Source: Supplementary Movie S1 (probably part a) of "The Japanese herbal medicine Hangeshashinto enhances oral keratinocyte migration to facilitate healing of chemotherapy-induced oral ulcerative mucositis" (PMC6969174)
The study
The authors scratch confluent layers of primary human oral keratinocytes (HOKs) grown on collagen-coated 96-well plates, add HST or vehicle in medium with 2% serum, and follow the wound with an automated live-cell imager (IncuCyte ZOOM). They also test the herbs in HST, signalling inhibitors, cancer cell lines and a rat model of oral ulcers.

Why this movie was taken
It is one of a pair showing the scratched area in cells given vehicle (a) or 100 µg/mL HST (b). The file has no treatment label; from the file order it is probably vehicle, but this is not certain. It is a single panel of unstained, label-free cells in greyscale, with no fluorescent marker. The scratch runs horizontally across the middle, with the cell layer above and below. Images were taken every 2 h for up to 72 h; the printed clock runs from day 0, 0:00 to day 2, 0:00 in the usable frames. A yellow scale bar is at lower left, but its value is not legible.

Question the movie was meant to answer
What do the cells at the wound edges and the cell-free area do over time after scratching, under this treatment, for comparison with the other condition?

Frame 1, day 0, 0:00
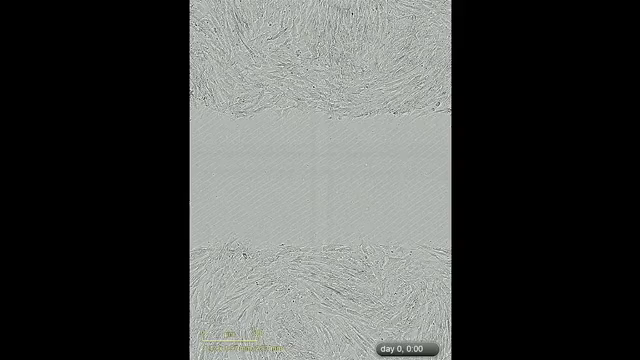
Two confluent sheets of oral keratinocytes face each other across a freshly scraped strip of collagen-coated plastic, a simple model of an oral ulcer losing its epithelial cover. In keratinocyte cultures generally, removing neighbours frees edge cells from contact restraint, while damage signals and growth factors acting through receptors such as EGFR drive Rac- and actin-based lamellipodia. Integrins grip the collagen, actomyosin pulls the cell body forward, and cells behind follow or divide to supply more cells. The low, 2% serum probably limits proliferation, so early closure should depend largely on migration. The experiment asks how fast this response proceeds under one treatment, probably vehicle, as a baseline for HST.

At time zero the response has not visibly begun: both margins are abrupt, no cells occupy the gap, and few protrusions extend beyond the edges. Fine, evenly spaced diagonal ridges cross the bare strip. They belong to the well surface itself and are too regular for collagen fibres, so they are probably texture in the plastic or its coating; whether they steer elongated cells is unknown. Many edge cells lie roughly along the wound instead of pointing into it, and a few rounded bodies there may be injured or detached cells. Behind them, the cells are densely packed, elongated and aligned in curving streams, more spindle-like than the cobblestone pattern typical of keratinocytes; label-free contrast cannot establish their differentiation state or identity.

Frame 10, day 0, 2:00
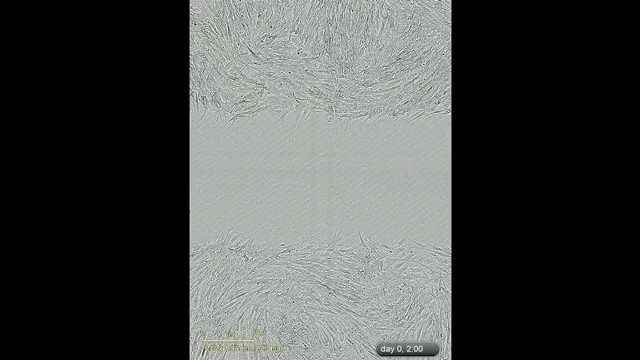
Edge cells on both sides have begun to polarise into the wound. Within the first hour, some margin cells push out short, pointed processes, and by two hours these are longer and more numerous, turning both abrupt borders into ragged fringes. The main cell fronts have barely advanced, so the cells are mostly extending and reorienting, with little net movement of their bodies. A response this fast at the free edge, with no visible cell crowding behind it, fits cytoskeletal remodelling better than new cells from division: probably local actin assembly, with new integrin contacts testing the exposed collagen.

The leaders project as separate, narrow spindles, not as a broad continuous sheet, although thin lamellipodia could be missed at this resolution. The response is patchy: some edge cells still lie along the border, so they have probably not yet repolarised. Behind them, the aligned streams largely keep their pattern, with only local shifts.

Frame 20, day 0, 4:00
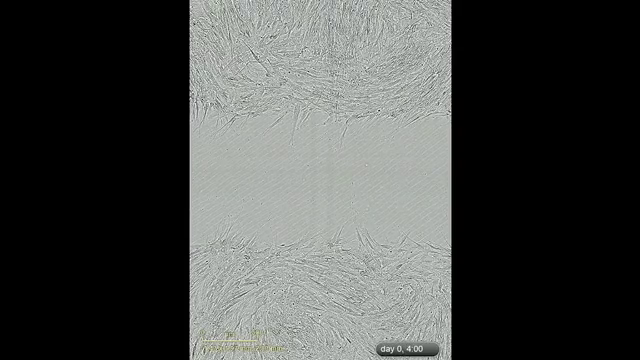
A few edge cells have moved from probing to invading. At the upper margin, several spindle cells now reach well beyond their neighbours. One long process, already stretched out by two hours, has held about the same reach while its base thickened, so the cell body is probably starting to follow its protrusion. That sequence fits the migration cycle known from other cells: actin pushes the front out, adhesions to collagen hold it, and myosin contraction draws the body forward.

Not every protrusion lasts. On the lower margin, the longest fine process has shortened while sturdier spindles stand beside it, suggesting that poorly anchored extensions are withdrawn. Between leaders, much of the border has hardly advanced, and some cells still lie along it, so leaders are not yet pulling a cohesive sheet.

Within the upper sheet, a dark spindle cell lengthens toward the wound and nearby streams shift slightly, showing that movement is not confined to the edge. This could be ordinary motility as much as a wound response.

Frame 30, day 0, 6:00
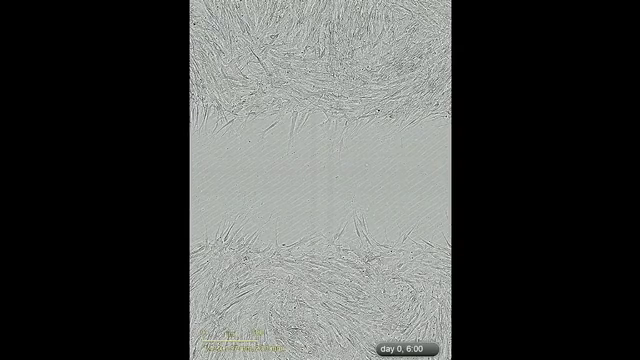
The first leaders are now completing the migration cycle, not just reaching out. At the upper margin, an oblique spindle cell shortens from the rear and now lies almost free in the wound while its front keeps its ground. This is direct evidence of body translocation, probably through myosin contraction and release of rear adhesions. Beside it, the long leader's tip creeps forward and its broader base follows.

The lower margin also recruits more cells: paired leaders advance together, and the cluster farther along becomes a denser fan of wound-pointing spindles. Cells are therefore following the earlier probes, but weak cohesion seems to let some move singly. Most of the border still lags and the gap remains wide, so this early invasion has covered little of it.

The dark spindle within the upper sheet shortens, then thins, with almost no net travel, favouring ordinary shape change over movement toward the wound.

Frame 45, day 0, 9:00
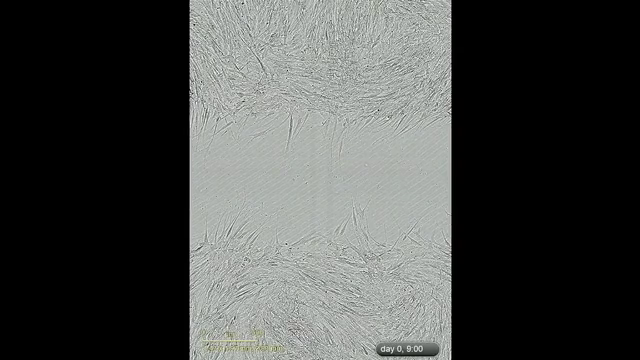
Invasion is spreading to more edge cells, while individual leaders still move in stages. The long leader at the upper margin best shows this: its tip gains little ground, but its shaft thickens into a dense body lying mostly within the wound. The cell has probably moved its contents into an anchored process by actomyosin contraction. Farther along that margin, another spindle fills out beside a fine new process, and near one end a very long, thin extension appears between seven and eight hours. Toward the other end, a whole row of spindles now slants into the wound together.

Commitment is not permanent. The oblique cell that was almost free in the wound stops advancing, becomes paler and lengthens more nearly along the border. It has probably flattened and repolarised, so leaving the sheet does not ensure directed travel.

On the lower margin, the paired leaders and the fan of spindles reach farther, and new projections join them. Cells now occupy about a quarter of the original gap, up from about a sixth at 6:00, through lone leaders and these loose groups of parallel spindles; the continuous sheets behind them hardly move. No clear division is visible, which fits early migration.

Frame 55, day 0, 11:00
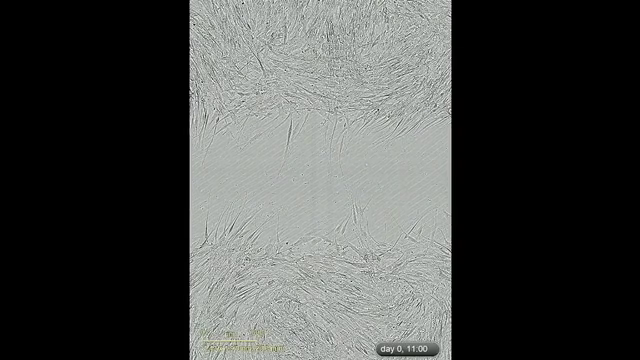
Several leaders have begun another round of extension, as migration in steps would predict. The long upper leader, whose body had caught up with its stalled tip, now sends a fine process well ahead. Its dense body slides slightly forward and its rear tapers away from the margin. Probably actin growth again outpaces body movement at the front, while rear adhesions loosen and myosin draws the cell on.

Neighbouring spindles lengthen too, as does a cell at one end of the lower margin, which throws out a long, straight process. The very thin extension near one end of the upper margin gains little reach but becomes more distinct, so it has probably filled out and anchored. The pale oblique cell also thins and lengthens, pointing partly back into the wound, so its earlier turn along the border was not a lasting loss of direction.

The paired lower leaders barely advance, showing that cells cycle out of step. Added together, these steps still gain ground at the steady pace of the earlier hours, about 2% of the original gap each hour, although the solid sheet edges hardly move.

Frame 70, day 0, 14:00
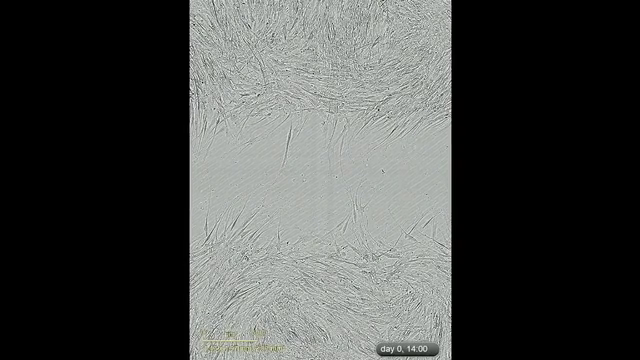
The long upper leader is now cashing in its last extension: its dense body slides along the fine process it sent ahead, and its rear draws farther from the upper sheet. The process therefore seems to have held on the collagen, probably letting actomyosin pull the cell along it. Body movement has followed reach again, supporting the stepwise cycle.

On the lower margin, the lone thin extension beside the fan gains a thicker, darker base with little new reach, so its cell body is probably entering it. Within the fan, spindles lengthen and one dark body edges forward.

Processes from the two sides have come much closer. A fine upper extension now reaches almost to the tall lower cluster, and the long leader's faint tip approaches the fan. True contact cannot be resolved, and such threads would not restore cover. Most of each front still lags, although streams within the lower sheet shift locally.

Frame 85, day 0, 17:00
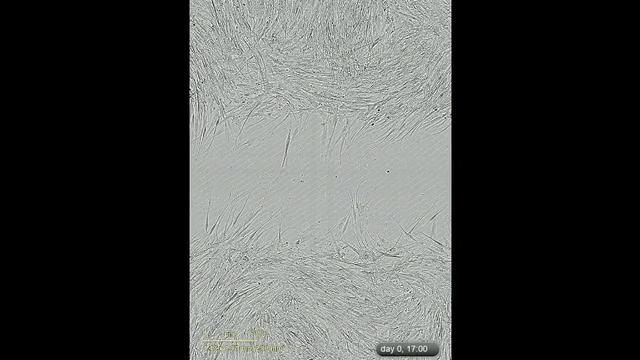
Invasion now draws on cells from within the upper sheet as well as those already at its edge. From about 15:00, a long, curved spindle emerges from the sheet and darkens as it reaches into the wound beside the older leaders. It has probably repolarised and squeezed between neighbours, whose adhesion seems weak. Shorter spindles also fill in near the middle of that margin.

The long upper leader keeps sliding forward, and its rear has clearly left the sheet, so it now travels essentially as a lone cell. Its gain over three hours is small, probably because adhesions must turn over before each pull. On the lower margin, the fan lengthens and a short, dark spindle moves obliquely outward as a whole body.

The fine threads that had nearly met across the gap have not become a visible bridge; the upper one looks fainter, perhaps partly withdrawn. Most of the wound remains bare, and no division is clearly visible.

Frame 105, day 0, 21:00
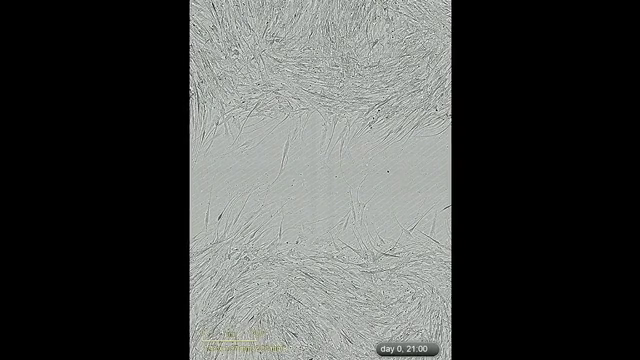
Rear release is now freeing leaders from the lower sheet. A spindle near the outer end of the fan shows it most clearly: its body creeps forward until about 20:00, then within the next hour shortens, darkens and jumps ahead along its own process, well clear of the margin. Slow advance followed by a quick shift suggests that myosin tension built up until the rear adhesions let go. The dense, compact body could also be rounding toward mitosis, but no daughter cells appear.

The lone spindle beside the fan also draws its body a little off the border. The short dark spindle near the other end keeps travelling as a whole, but largely along the wound, so its speed adds little to closure.

The long upper leader becomes broader and paler as it slides on, probably flattening onto the collagen. From about 19:00 its thin front lies alongside the longest process of the lower fan, so processes from the two sides now overlap there, although true contact cannot be resolved. Such threads add little cover: the occupied part of the gap grows only from about 36% to 38% in these four hours, so the invasion is losing pace.

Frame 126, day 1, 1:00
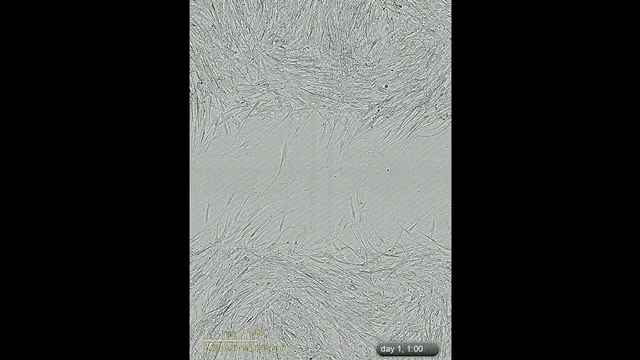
The compact leader freed from the lower sheet is spreading and advancing again, which favours recoil after rear release over mitosis. It moves on, still dense, until about 23:00, then by 1:00 pales and lengthens into a spindle, with no clear pair of daughters. It has probably re-formed adhesions on the collagen. A spindle nearer the end of that margin pushes a fine process well ahead while its body barely moves. On the other side of the fan, the lone spindle pulls its body off the border, passing a thin, curved process that stays behind and so belongs to another cell.

The short dark spindle that was travelling along the wound leaves the field by about 23:00, so its loss from view is not death or retreat. Near the middle, a fine upper process now seems to reach the tall lower cluster, but contact remains unresolved.

A dark round body appears within the upper sheet at the end; rounding for division, a dying cell and floating debris are all possible. Individual cells still move, but the occupied share of the gap stays near 38% over these four hours, so their shifts no longer add up to closure.

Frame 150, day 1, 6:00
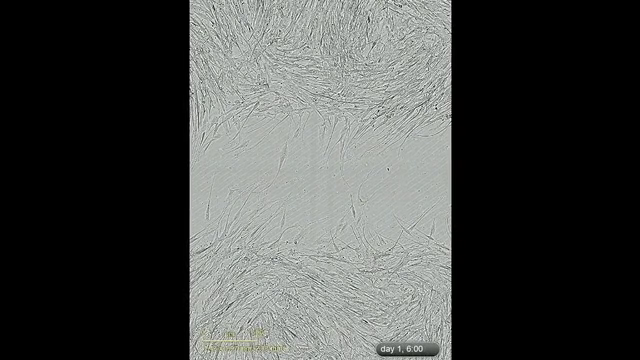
A cell in the upper sheet rounds up and then probably breaks down. The dark round body seen at 1:00 becomes irregular with a smaller piece beside it at 2:00, shrinks to two dark specks by 3:00–4:00, and has almost vanished by 6:00. Mitotic rounding usually ends within about an hour in two respreading daughters; here the remnants shrink for several hours in one place and no spreading pair is visible. That favours death and fragmentation, although daughters slipping in among the dense spindles cannot be excluded. Either way, one event adds nothing visible to closure.

At the wound, leaders mostly hold or reverse. The long upper leader keeps nearly the same position, and the compact lower leader draws its body slightly forward while its front splays into a short, branched tip. In the tall lower cluster, a forked process largely withdraws while the neighbouring body becomes denser, probably because its outer adhesions failed and contractility won. The fine upper thread still approaches this cluster without resolved contact. Near the middle of the upper margin, spindles darken and lengthen, and farther along a new thin process emerges. Recruitment continues, but most of the gap stays bare.

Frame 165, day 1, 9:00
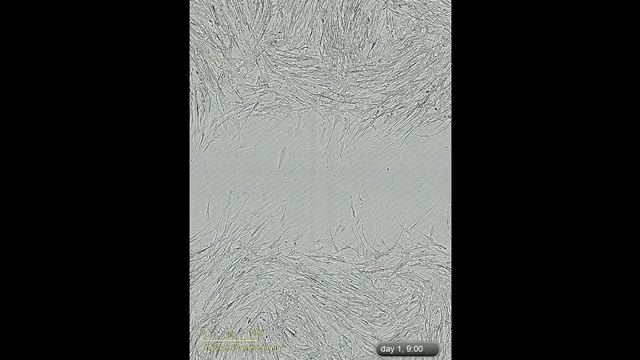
Migration has slowed to a near standstill, with cells holding their adhesions and changing shape more than moving. The long upper leader keeps almost the same body position and reach through 9:00, and the spindles along the upper margin still hold their narrow outward processes. Probably their focal contacts on the collagen are now stable and balance myosin pull, so cells neither advance nor recoil. Limited growth-factor drive in 2% serum could add to the pause, but the movie cannot test this.

Small changes show that the cells remain active. The compact lower leader pales and thins without clear forward travel, probably respreading, and a small spindle between the tall lower cluster and its neighbours broadens at the border. The fine upper thread persists toward that cluster, still without proven contact.

The upper sheet's streams shift only locally, with no clear division to add cells. Three hours bring almost no new coverage, so most of the wound stays bare.

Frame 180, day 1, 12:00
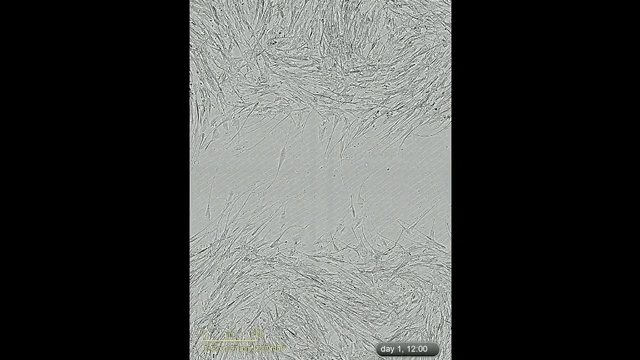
The wound edges remain in balance, with most leaders staying anchored instead of advancing. The long upper leader and the compact lower leader hold almost the same body positions for three more hours, so the pause seen at 9:00 is lasting. Stable collagen adhesions probably still resist myosin pull without the protrusion and rear release needed for another step.

Local remodelling continues at the lower margin. A curved spindle gains a denser body near its base while its long process keeps its reach, probably by gathering its contents or contracting. Just beyond it, the spindle that had left the border beside the fan becomes faint and broken in outline, from flattening, partial withdrawal or failing health.

Small, dark, clustered bodies become clearer at the upper margin by about 10:00 and deeper in that sheet by about 11:00. A few have stood at that margin since the evening of the first day, but they are now more numerous in the sheet. They could be blebs or fragments of dying cells, but debris is possible, and no paired daughters support division. Little new cover is gained.

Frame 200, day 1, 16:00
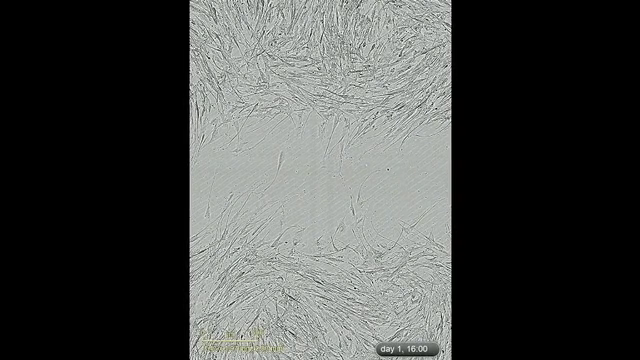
The long upper leader breaks the stalemate slightly, probably by releasing its rear adhesions. It holds position for most of this interval, then, late on, the thin tail toward the upper sheet is drawn in and the rear becomes blunt. The dense body sits slightly farther into the wound, with its front process still extended. Myosin tension against firm front adhesions would produce this order, although the net gain is small.

Other cells mostly remodel in place. The compact lower leader stays put, pulls in its splayed front and by 15:00–16:00 narrows into a short, dense spindle, while the spindle nearer the end of that margin pales. The curved process rising from the tall lower cluster becomes more distinct and reaches back toward the upper side. Below it, a spindle near the border bends into a loop, so not all new shape change is directed forward. The fine upper thread looks fainter and broken, weakening the case for a lasting bridge.

The dark clustered bodies persist at the upper margin but fade deeper in the sheet, with no clear daughter pair, so fragments or debris remain likelier than division. Most of the wound stays bare.

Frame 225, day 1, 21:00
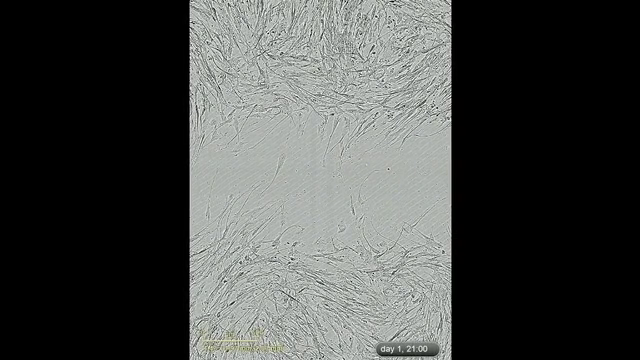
Cells in both sheets are probably dying or shedding fragments while the wound gains no cover. Small, dark, rounded bodies multiply: a close pair stands out near one end of the upper margin by 18:00, another appears at that edge by about 19:00, several stand out in the lower sheet, and more appear deeper in the upper sheet by 21:00. Most lie over the cells. Some could still be floating debris caught there, since one similar body drifted in and has rested on bare collagen, far from any cell, since the first afternoon. Rounding for mitosis remains possible for some, but no spreading daughter pairs follow. Prolonged low serum may contribute to cell loss; the movie cannot test this.

At the lower border, the looped spindle contracts into a compact body slightly farther into the wound and loses its visible link to the margin, probably as its rear adhesions fail. The long upper leader slides forward only slightly, while the fine upper thread breaks into specks, so it formed no lasting bridge. Cells still occupy only about 40% of the original gap, as they did before this interval.

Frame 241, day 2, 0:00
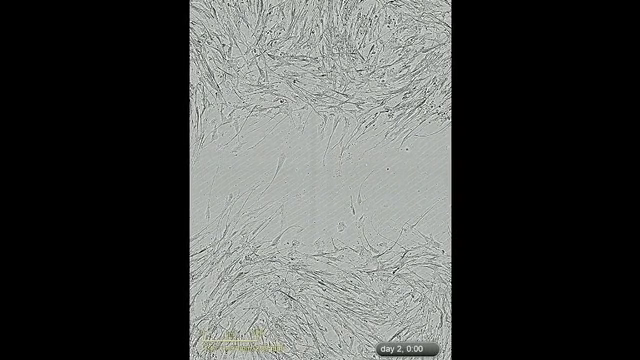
By two days the wound has stalled open: leaders keep their anchors and mostly adjust shape. The long upper leader barely moves, its front process still overlapping those of the lower fan. Near the tall lower cluster, the curved process straightens and slightly shortens while its base darkens, probably because myosin tension is pulling it taut between adhesions. The compact cell freed from the lower border turns paler and more speckled, so it may be respreading or breaking down.

Dark round bodies keep changing. By about 23:00 one appears at the upper margin and another over bare collagen, just off the tip of an upper spindle; the second could be a detached cell, a fragment or debris. At the end, an upper edge spindle becomes dark and beaded, suggesting contraction or injury.

Overall, quick polarisation and stepwise invasion by lone cells and loose groups gave way to a lasting pause, with no clear supply of new cells. Cells end on about 41% of the original gap. In the paired movie a wound of the same starting width is almost fully covered by this time, which fits this one being the vehicle condition.

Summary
Scratching frees keratinocytes at two sheet edges to move onto bare collagen. In migrating cells generally, actin extends the front, integrins grip, and myosin draws up the body before the rear releases. The movie shows the matching shape changes but no molecules. Both borders are abrupt at 0:00; edge cells send out pointed processes by 2:00 and the first spindles enter the gap by 4:00–6:00. Leaders advance in steps: reach, body sliding, then rear release. The long upper leader leaves its sheet by about 17:00, and a lower leader jumps free at about 21:00. Lone spindles and loose groups of parallel spindles gain about 2% of the gap per hour until 12:00, reach about 36% by 17:00, then level off near 40% from about 21:00; the solid sheet edges behind them hardly move. Dark compact bodies multiply over the sheets from about day 1, 6:00, probably partly cell death or fragments. At day 2, 0:00 the gap remains open. One cell that rounded up more likely broke down than divided, and no clear supply of new cells appears.

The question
Under this treatment, edge cells polarise within hours and invade as spindles, but closure stops early. Comparing 0:00, 9:00 and 21:00 shows the invasion; comparing 21:00 with day 1, 9:00 and day 2, 0:00 shows the stall. Thin processes from the two sides overlap at one place from about 19:00 to the end, but cells do not fill in and no continuous cover forms. In the paired movie, a wound of the same starting width is half covered by 12:00, about 85% by 22:00 and nearly closed at day 2, 0:00. This contrast fits the expected labels, vehicle here and HST there, and would mean that HST speeds and sustains closure. Neither file carries a label, however; each shows one field, and the last day of the 72 h is missing. Migration and proliferation cannot be separated with certainty.

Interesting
First, the cells are spindle-shaped in both movies, form swirling streams and often leave the sheet singly. This could mean weak cell–cell adhesion, a partial epithelial–mesenchymal state or fibroblast contamination. Keratinocytes at FGF2-treated mouse wounds also migrate as single spindles with less E-cadherin and more vimentin [PMC7596476]. I am confident of the shape but not its cause. Staining for keratin 14, E-cadherin, vimentin and a fibroblast marker would help.

Second, leaders stall with long processes still extended, while much collagen remains free. The paired wound keeps closing over the same hours, so time in culture alone does not force the stall. Stable adhesions, fading growth-factor drive or declining health could explain it; its cause is a guess. Adding EGF or fresh serum on day 1, with live paxillin and actin imaging, would separate these ideas.

Third, by day 2 cells in the sheets look darker and more separated. The darkening alone means little, because contrast rises by a similar amount in the paired movie. The dark compact bodies, however, multiply several-fold here and stay roughly constant there, so cell loss may be starving the edge of followers. My confidence is moderate. Nuclear counts with caspase-3/7, membrane-leak and EdU labels would test it.

